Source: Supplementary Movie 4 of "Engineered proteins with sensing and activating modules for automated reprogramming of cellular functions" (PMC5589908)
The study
The authors build single proteins that combine a FRET sensor of tyrosine phosphorylation with an enzyme, fuse them to SIRPα (the macrophage receptor for CD47), and test them in macrophages meeting target cells.

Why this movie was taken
It compares two constructs in primary mouse bone marrow-derived macrophages given Toledo cells, a human B-cell lymphoma line that carries CD47 and CD20, pre-coated (opsonized) with the anti-CD20 antibody rituximab. Upper panels: SIRPα Shp2-iSNAP, which includes the Shp2 phosphatase (PTP) domain. Lower panels: the ΔPTP version without that domain. Left: FRET/ECFP ratio image of the macrophage expressing the construct; cold colours (blue) are low ratio, hot colours (red) high ratio, and pixel brightness follows ECFP intensity. The ratio is designed to rise when the sensing peptide is phosphorylated and binds the SH2 domain. Right: DIC of the same field, where unlabelled cells are also visible. Frame interval, total duration and scale are not given.

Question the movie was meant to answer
How do the sensor signal and the macrophage's handling of the Toledo cells behave over time with each construct?

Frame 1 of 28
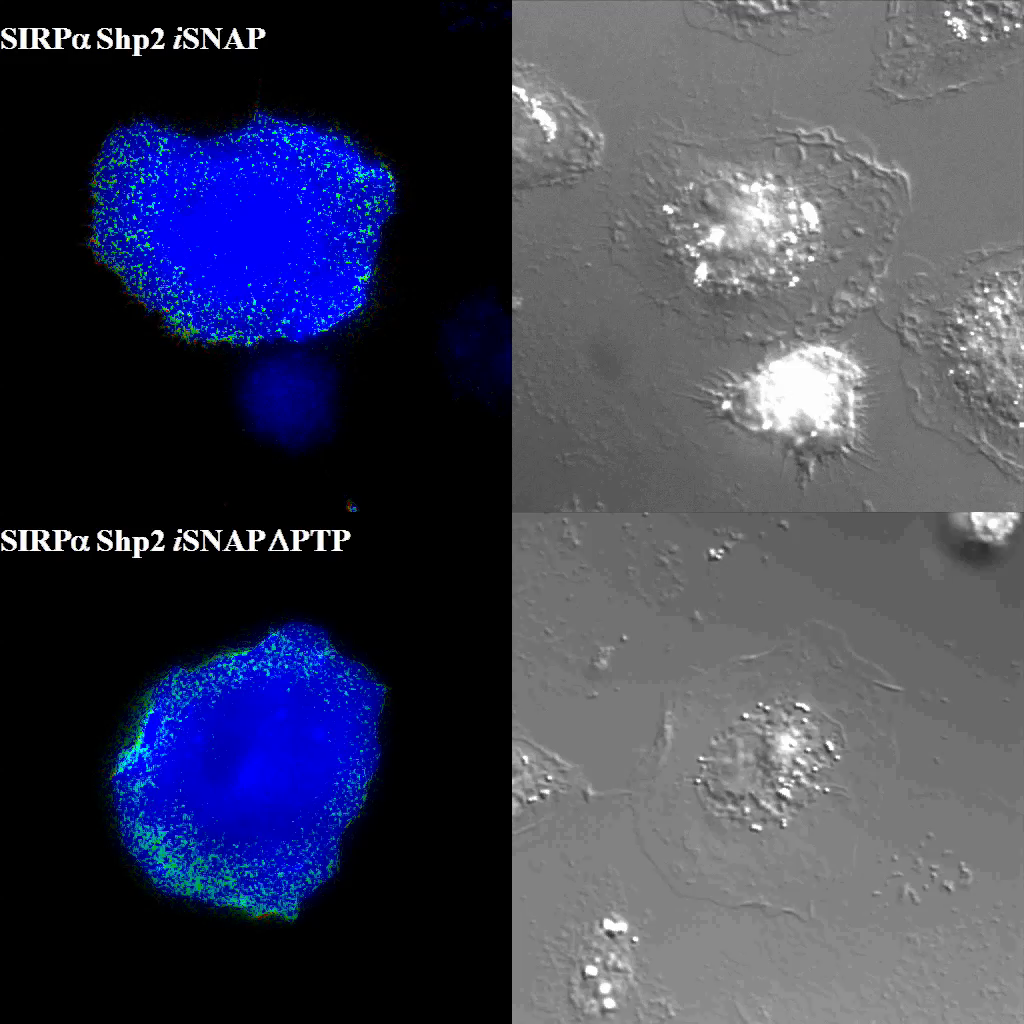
Each construct is carried by one mouse macrophage, a cell in which two opposing inputs meet. Rituximab on Toledo cells should engage Fcγ receptors, which are known to act through Src-family kinases and Syk to drive the actin remodelling of phagocytosis. CD47 normally binds SIRPα, whose phosphorylated ITIM motifs recruit Shp1 and Shp2 and restrain engulfment. Here SIRPα carries its own sensing peptide and SH2 module, so phosphorylation should raise the FRET ratio; in the full construct that same event should also free the attached phosphatase. ΔPTP reports without that enzyme, so the comparison asks what tethered phosphatase activity adds.

For now both macrophages look basal. Their bodies give a uniformly low ratio, as expected of a mostly unphosphorylated sensor. Scattered higher values lie in the thin periphery, more densely along one margin of the ΔPTP cell; these may be patchy kinase activity, but noise is likely where little ECFP is present. DIC shows both cells spread, with ruffled lamellae and vesicle-rich centres.

Neither macrophage has formed an obvious phagocytic cup. The rounded, spiky cell beside the upper one gives only faint signal and could be another, poorly spread macrophage or a target; the round cell far from the ΔPTP macrophage could be a Toledo cell.

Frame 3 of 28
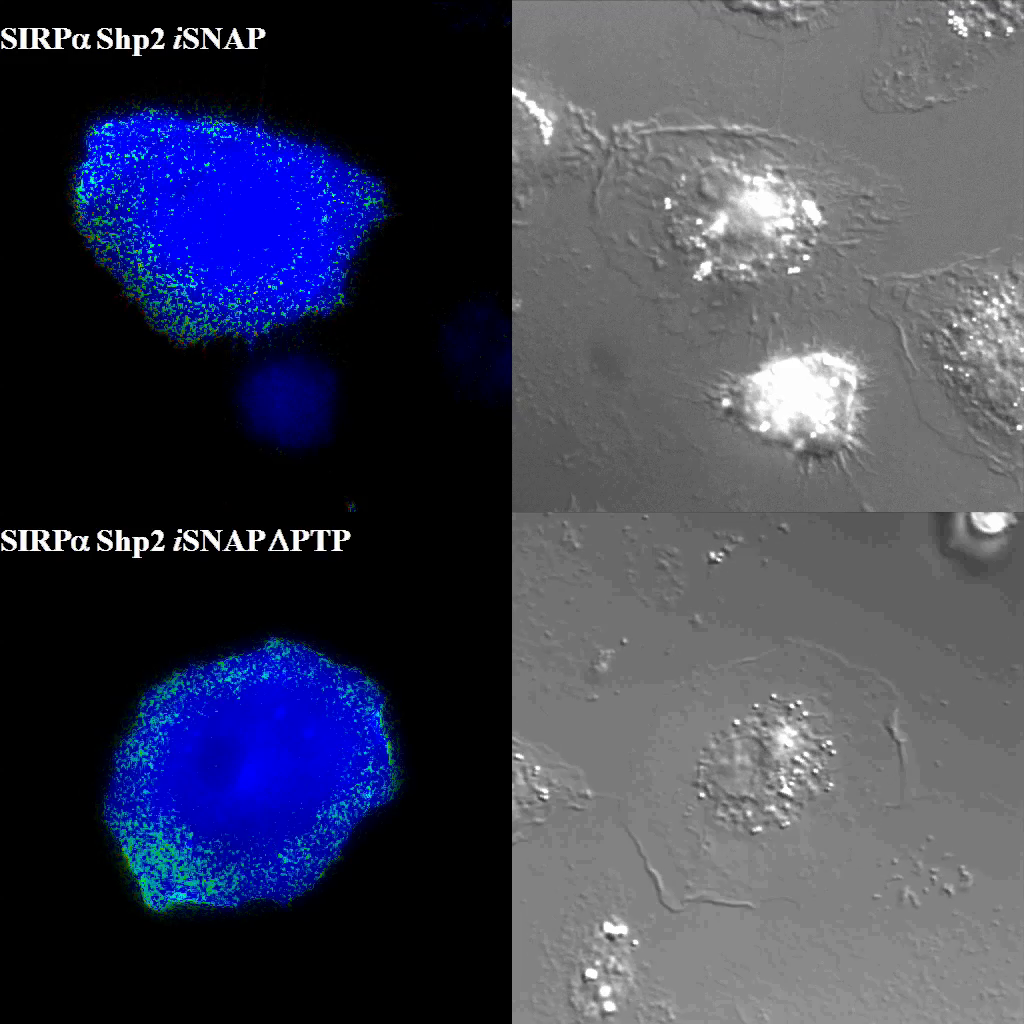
Both macrophages are probing their surroundings with moving lamellae, without yet handling a target. The upper cell withdraws its ruffled margin on one side, leaving thin fibres probably still stuck to the substrate, and pushes out on the opposite side until its edge meets a neighbouring macrophage and folds into ruffles. Its granule-filled centre barely moves, so this is peripheral remodelling, presumably Rac-driven actin assembly on one side and contraction on the other. The ΔPTP macrophage also shifts its ruffles to new stretches of its margin.

The sensor still reads low in both cell bodies. In the ΔPTP cell, the raised ratio at the edge relocates along with the ruffles; Src-family activity there could explain this, but so could edge movement between the two FRET exposures.

The spiky cell holds its place with anchored processes, which favours an adherent macrophage over a lymphoma target, and the upper macrophage's margin has drawn back from it. The round cell remains out of the ΔPTP macrophage's reach.

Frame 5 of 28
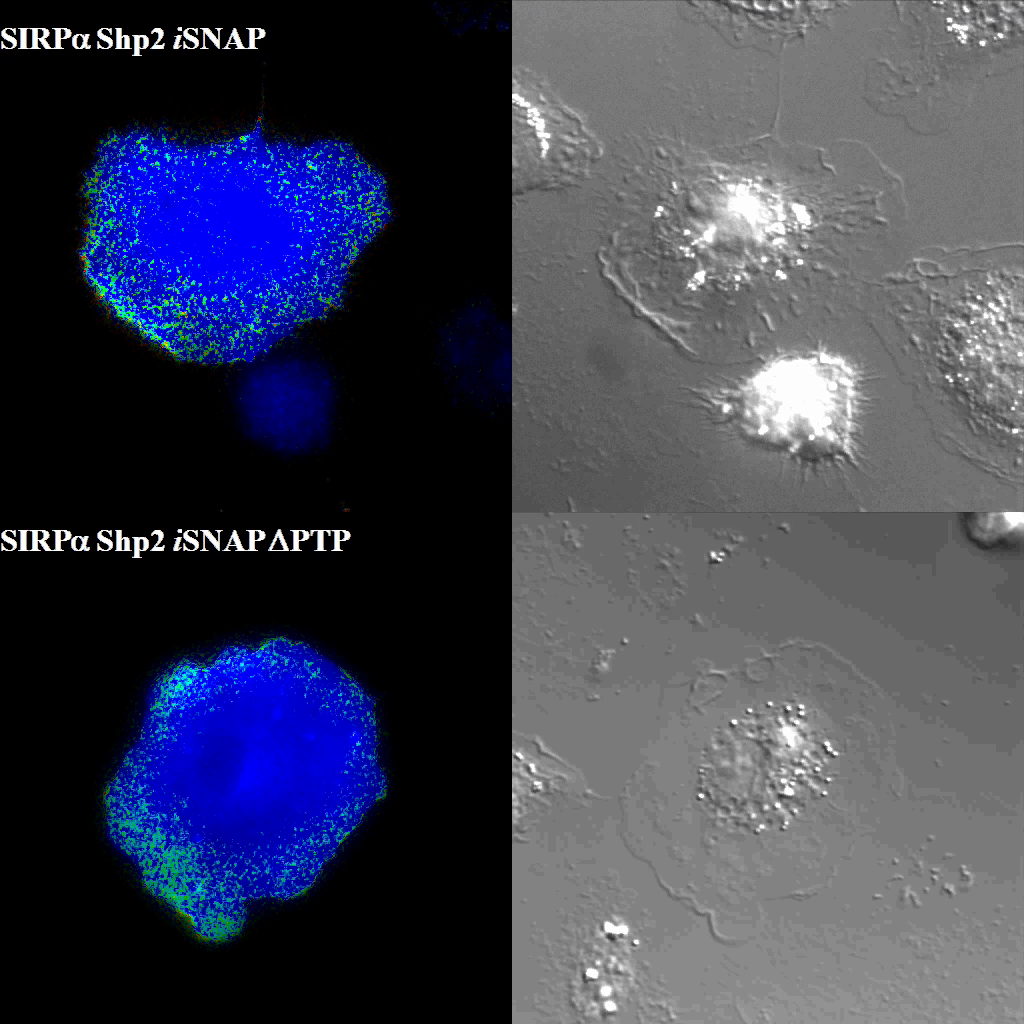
Both macrophages keep surveying rather than engulfing, with protrusion and retraction trading places around their margins. The upper cell first ruffles against its neighbour, then pulls back from that contact. As its edge retreats, a thin tether that was barely visible before stands out between it and another macrophage, probably a membrane strand pulled taut. It then spreads a thin lamella on the far side and raises a thick ruffle along another margin, while its edge returns to the spiky cell without forming a cup. This switching fits local cycles of actin assembly and contraction.

The ΔPTP macrophage extends a rounded lobe, and its earlier ruffles on the far side flatten.

Intermediate ratios become more widespread in the upper cell's lamella and concentrate along its new ruffle; in ΔPTP they follow the new lobe and ruffles. Both bodies stay low. Since both constructs do this without a captured target, it probably reflects edge activity or thin-edge noise, not CD47 engagement. The round, possible Toledo cell drifts farther from the ΔPTP cell.

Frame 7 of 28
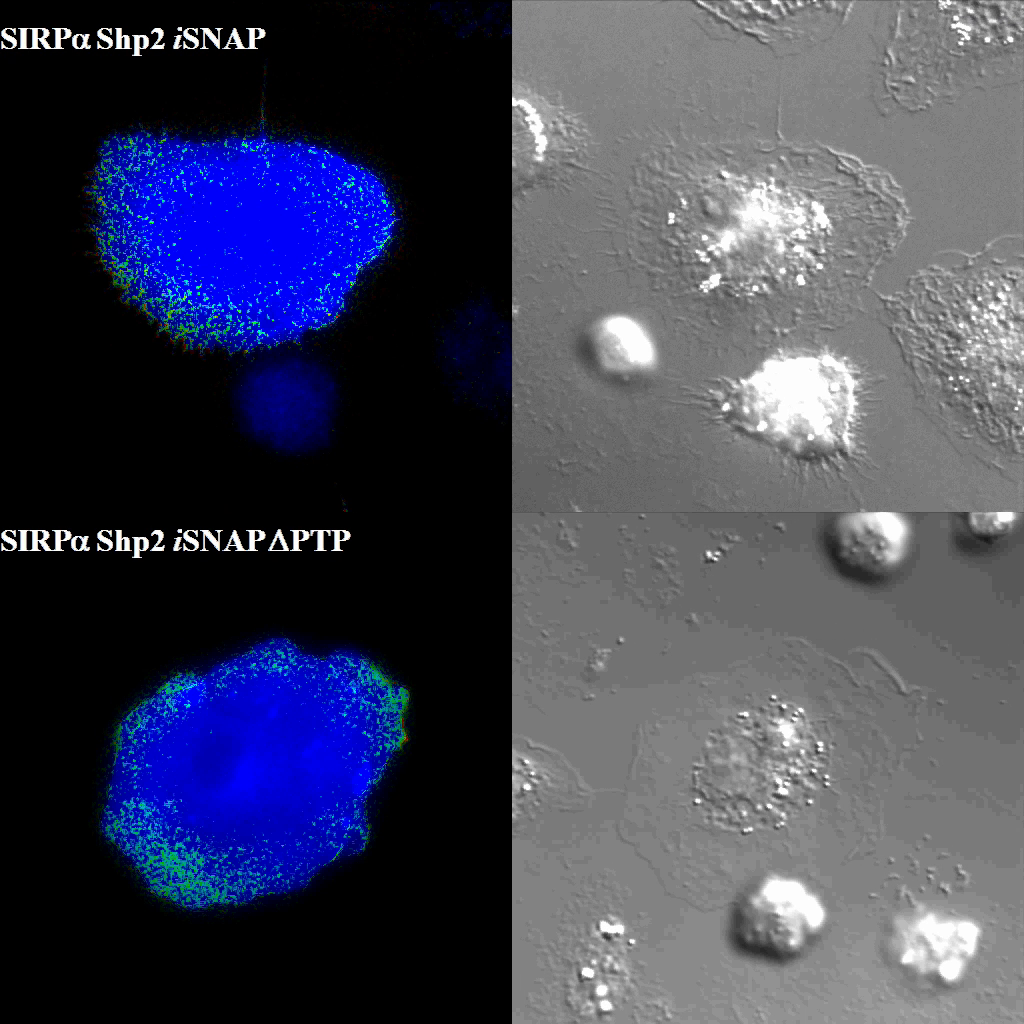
Target cells have probably just been added, ending the resting phase. Between frames 6 and 7, round cells absent before appear in both fields, which fits rituximab-coated Toledo cells settling from suspension. One lies just off the upper macrophage's margin; another sits at or slightly over the ΔPTP macrophage's edge, with more farther away. Their sudden arrival makes the round cell seen earlier a less certain Toledo cell.

Neither macrophage has formed a cup. Fcγ receptors and SIRPα need close membrane apposition to meet IgG and CD47, and DIC cannot show whether the nearby targets are already bound or merely lying close. The sensor does not rise locally beside either one: intermediate ratios along the upper macrophage's nearby margin were already present, and both bodies remain low.

Ruffling continues independently. The upper cell's thick ruffle collapses before the target appears, leaving fine fibres as its opposite lamella advances. The ΔPTP cell withdraws its lobe and ruffles away from its nearest target, with raised ratio following that new ruffle, again favouring an edge effect.

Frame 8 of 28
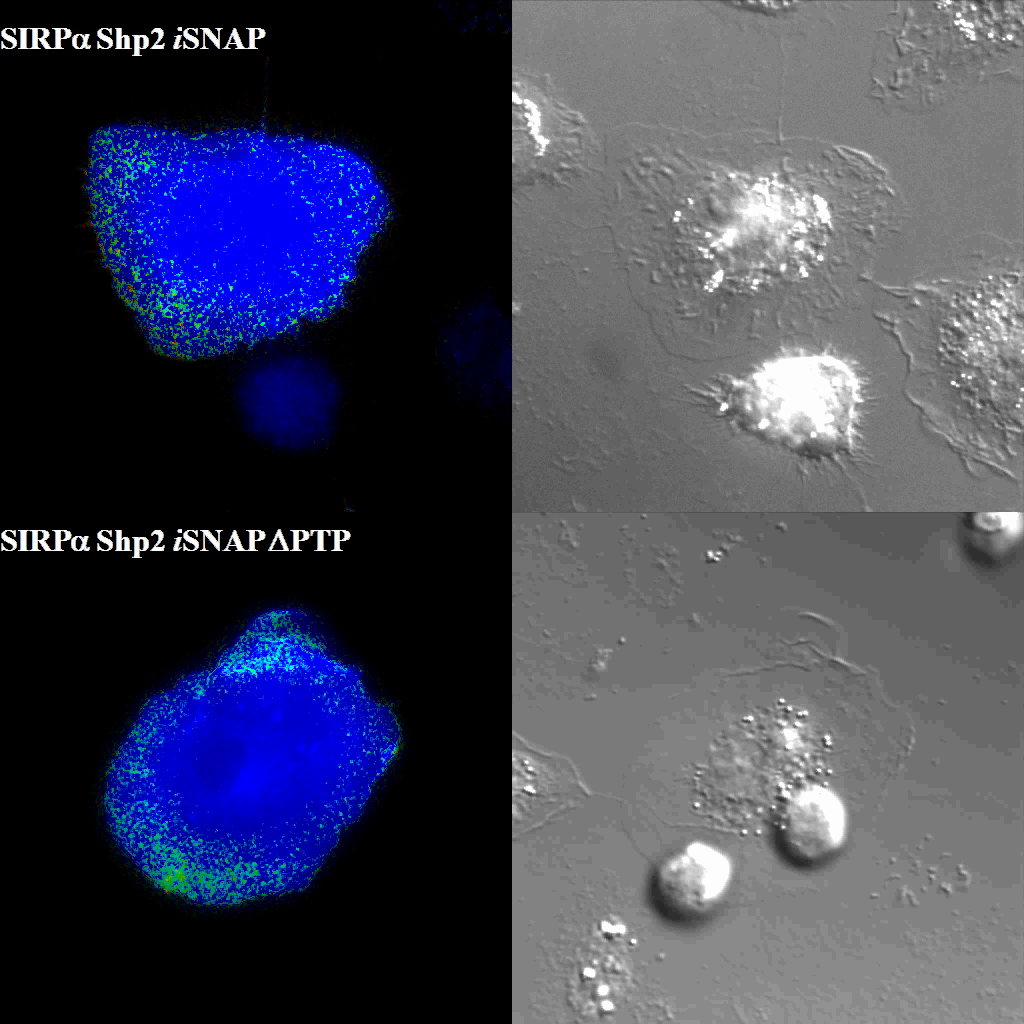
Target contact is still loose in the full-construct field but may be starting in the ΔPTP one. The round cell beside the upper macrophage is gone, so Fcγ receptors had probably not held it firmly.

In the ΔPTP field the round cells have also shifted, too far to match individually. One now overlies the macrophage near its granule-rich centre and another sits over its thin margin. This brings IgG and CD47 close to Fcγ receptors and SIRPα, but neither target is wrapped, and settling or drift could have put them there.

The sensor gives a first hint of a contact response. Beneath the marginal target, a compact spot rises above a margin that was already moderately raised, and it is the strongest local rise in this cell. One frame cannot yet separate contact signalling from edge activity. The ratio stays low around the target near the centre. A new ruffled lobe on the far side carries only a broader, weaker rise, as earlier ruffles did. The upper macrophage, now without its target, smooths and broadens its lamella, where intermediate ratios persist.

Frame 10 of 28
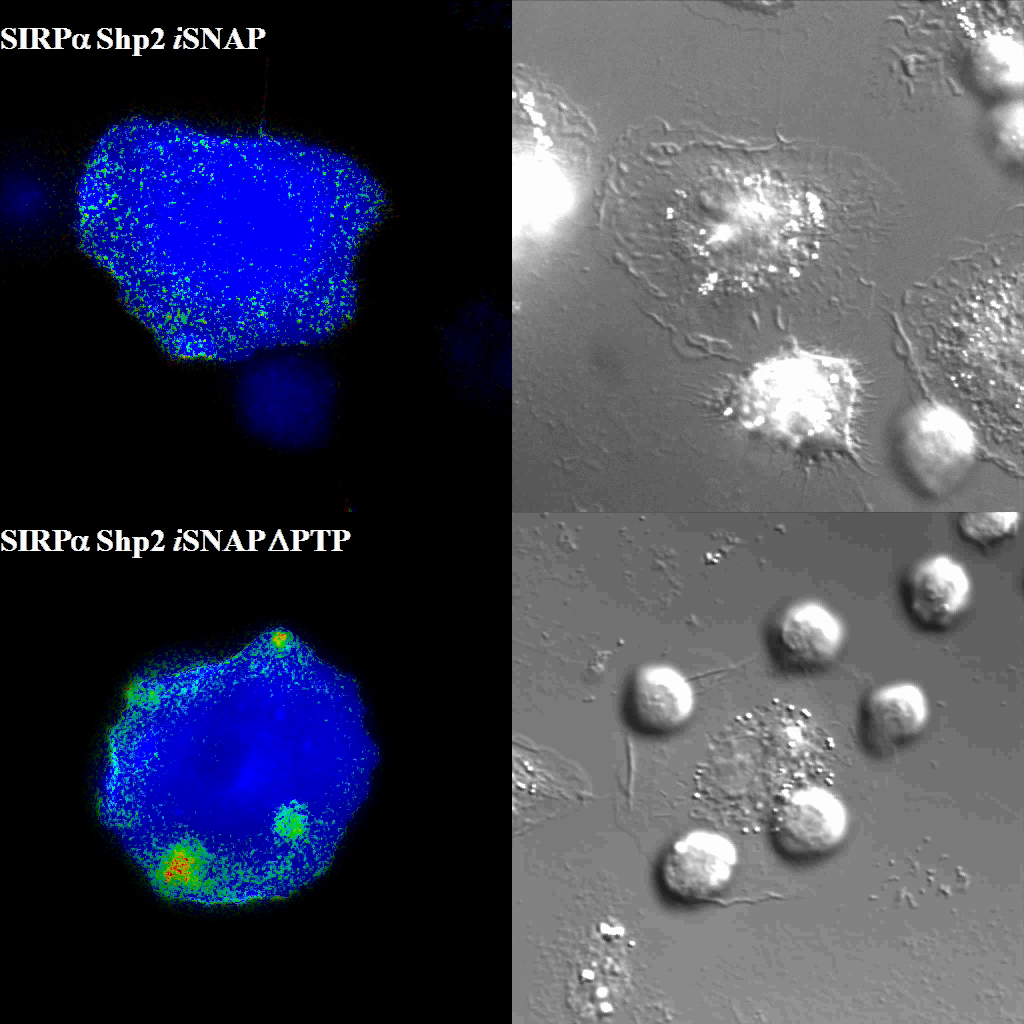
The ΔPTP macrophage is now clearly signalling at its target contacts. The patch of raised ratio beneath the marginal target jumps at frame 9 and holds at frame 10, and a second emerges beneath the target near the granule-rich centre, well away from any ruffle. These two targets now barely move, so they are probably bound. More targets arrive, and two at the margin immediately coincide with new raised spots, while a third shows none. The patches are narrower than the targets, as expected of contact zones, and one lies far from any edge, so edge activity cannot explain them all.

Src-family kinases are probably phosphorylating the sensor there, but CD47–SIRPα clustering and Fcγ receptor activation could each contribute. No cup is evident, so phosphorylation precedes visible engulfment.

The upper macrophage only remodels its ruffles; the new round cells reach its neighbours instead. Its lack of focal signal therefore says nothing yet about the PTP domain.

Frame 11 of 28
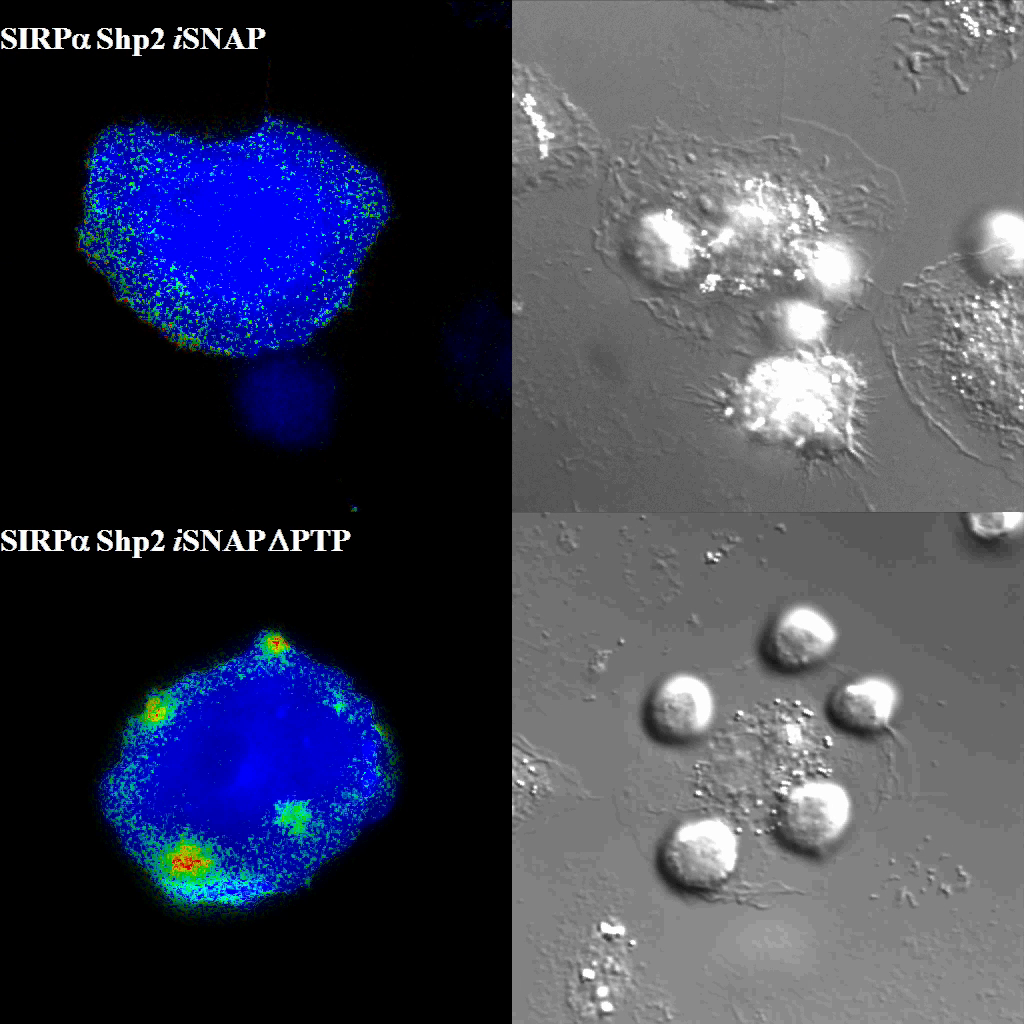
The full-construct macrophage now has targets of its own. Three round cells, probably Toledo, arrive between these frames: two against opposite sides of its granule-rich body and one between its margin and the spiky cell. None has a focal rise in ratio beneath it. They look blurred and may still be settling above the membrane, so receptors may not yet be engaged. Later frames can test whether the tethered phosphatase is keeping its own sensor dephosphorylated.

The ΔPTP macrophage strengthens its contacts. The patch under one marginal target becomes compact and more intense as that target shifts inward, and patch and target move together, which supports real binding. The previously silent target also moves inward while the macrophage advances a ruffled lamella toward it; a faint raised spot now lies there, possibly a new contact. The signal near the granules stays intermediate. No cup is visible, so probable kinase activity at these contacts still precedes visible engulfment.

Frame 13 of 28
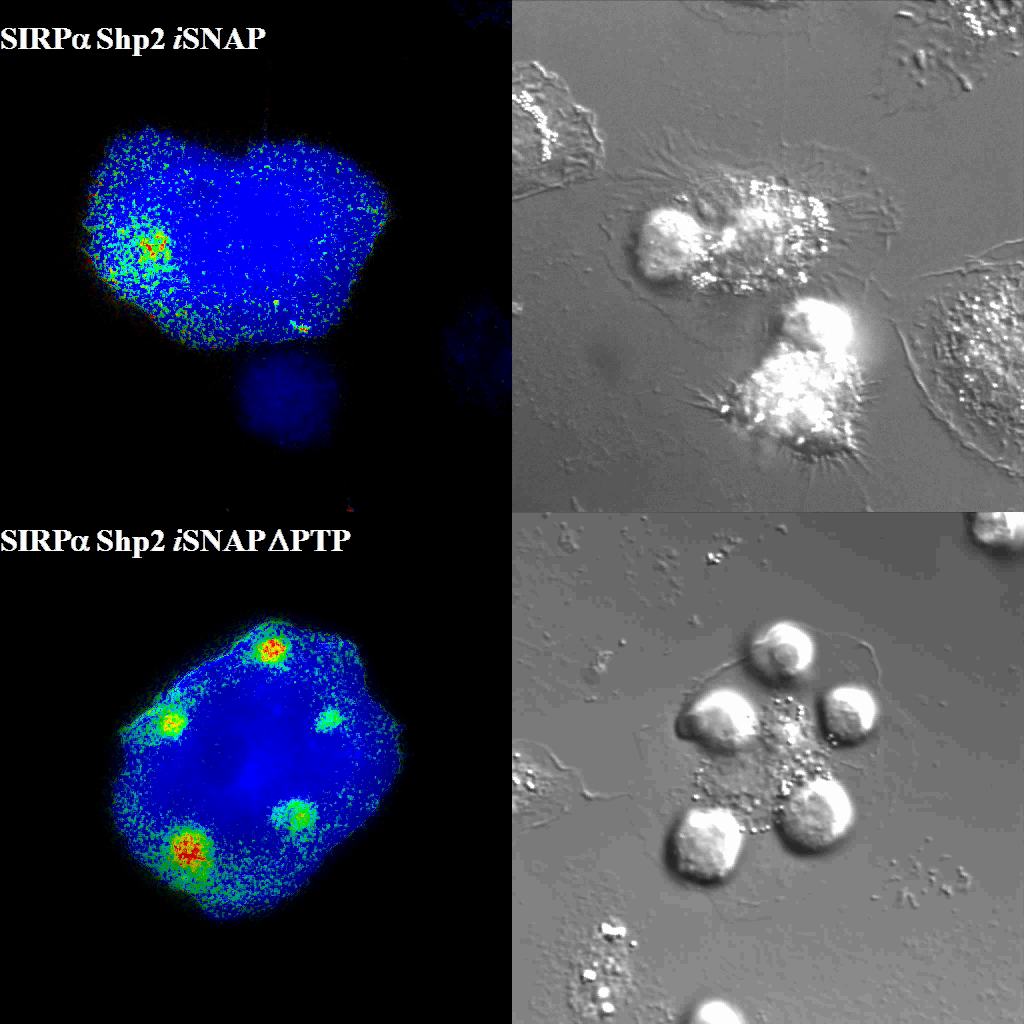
The full-construct macrophage now signals at target contacts too, so the tethered phosphatase does not abolish the sensor response. Under the target beside its granules, a weak patch of raised ratio appears at frame 12 and strengthens by frame 13 while the target stays put. The delay suggests that membrane apposition was needed first. A smaller spot forms where its margin meets the target lodged against the spiky cell. The third target drifts off without a clear patch, so it was probably never firmly bound. The macrophage's opposite margin retracts, leaving radial fibres.

The ΔPTP macrophage now has five targets, each paired with a raised patch; the faint spot noted earlier has persisted, confirming that contact. Its lamella advances past one marginal target, carrying its edge beyond the contact. Another target shifts inward faster than its patch, which stays under a narrow outer extension, probably a point of adhesion. Neither macrophage shows a clear cup. Patch strength varies between targets, so the constructs cannot yet be ranked.

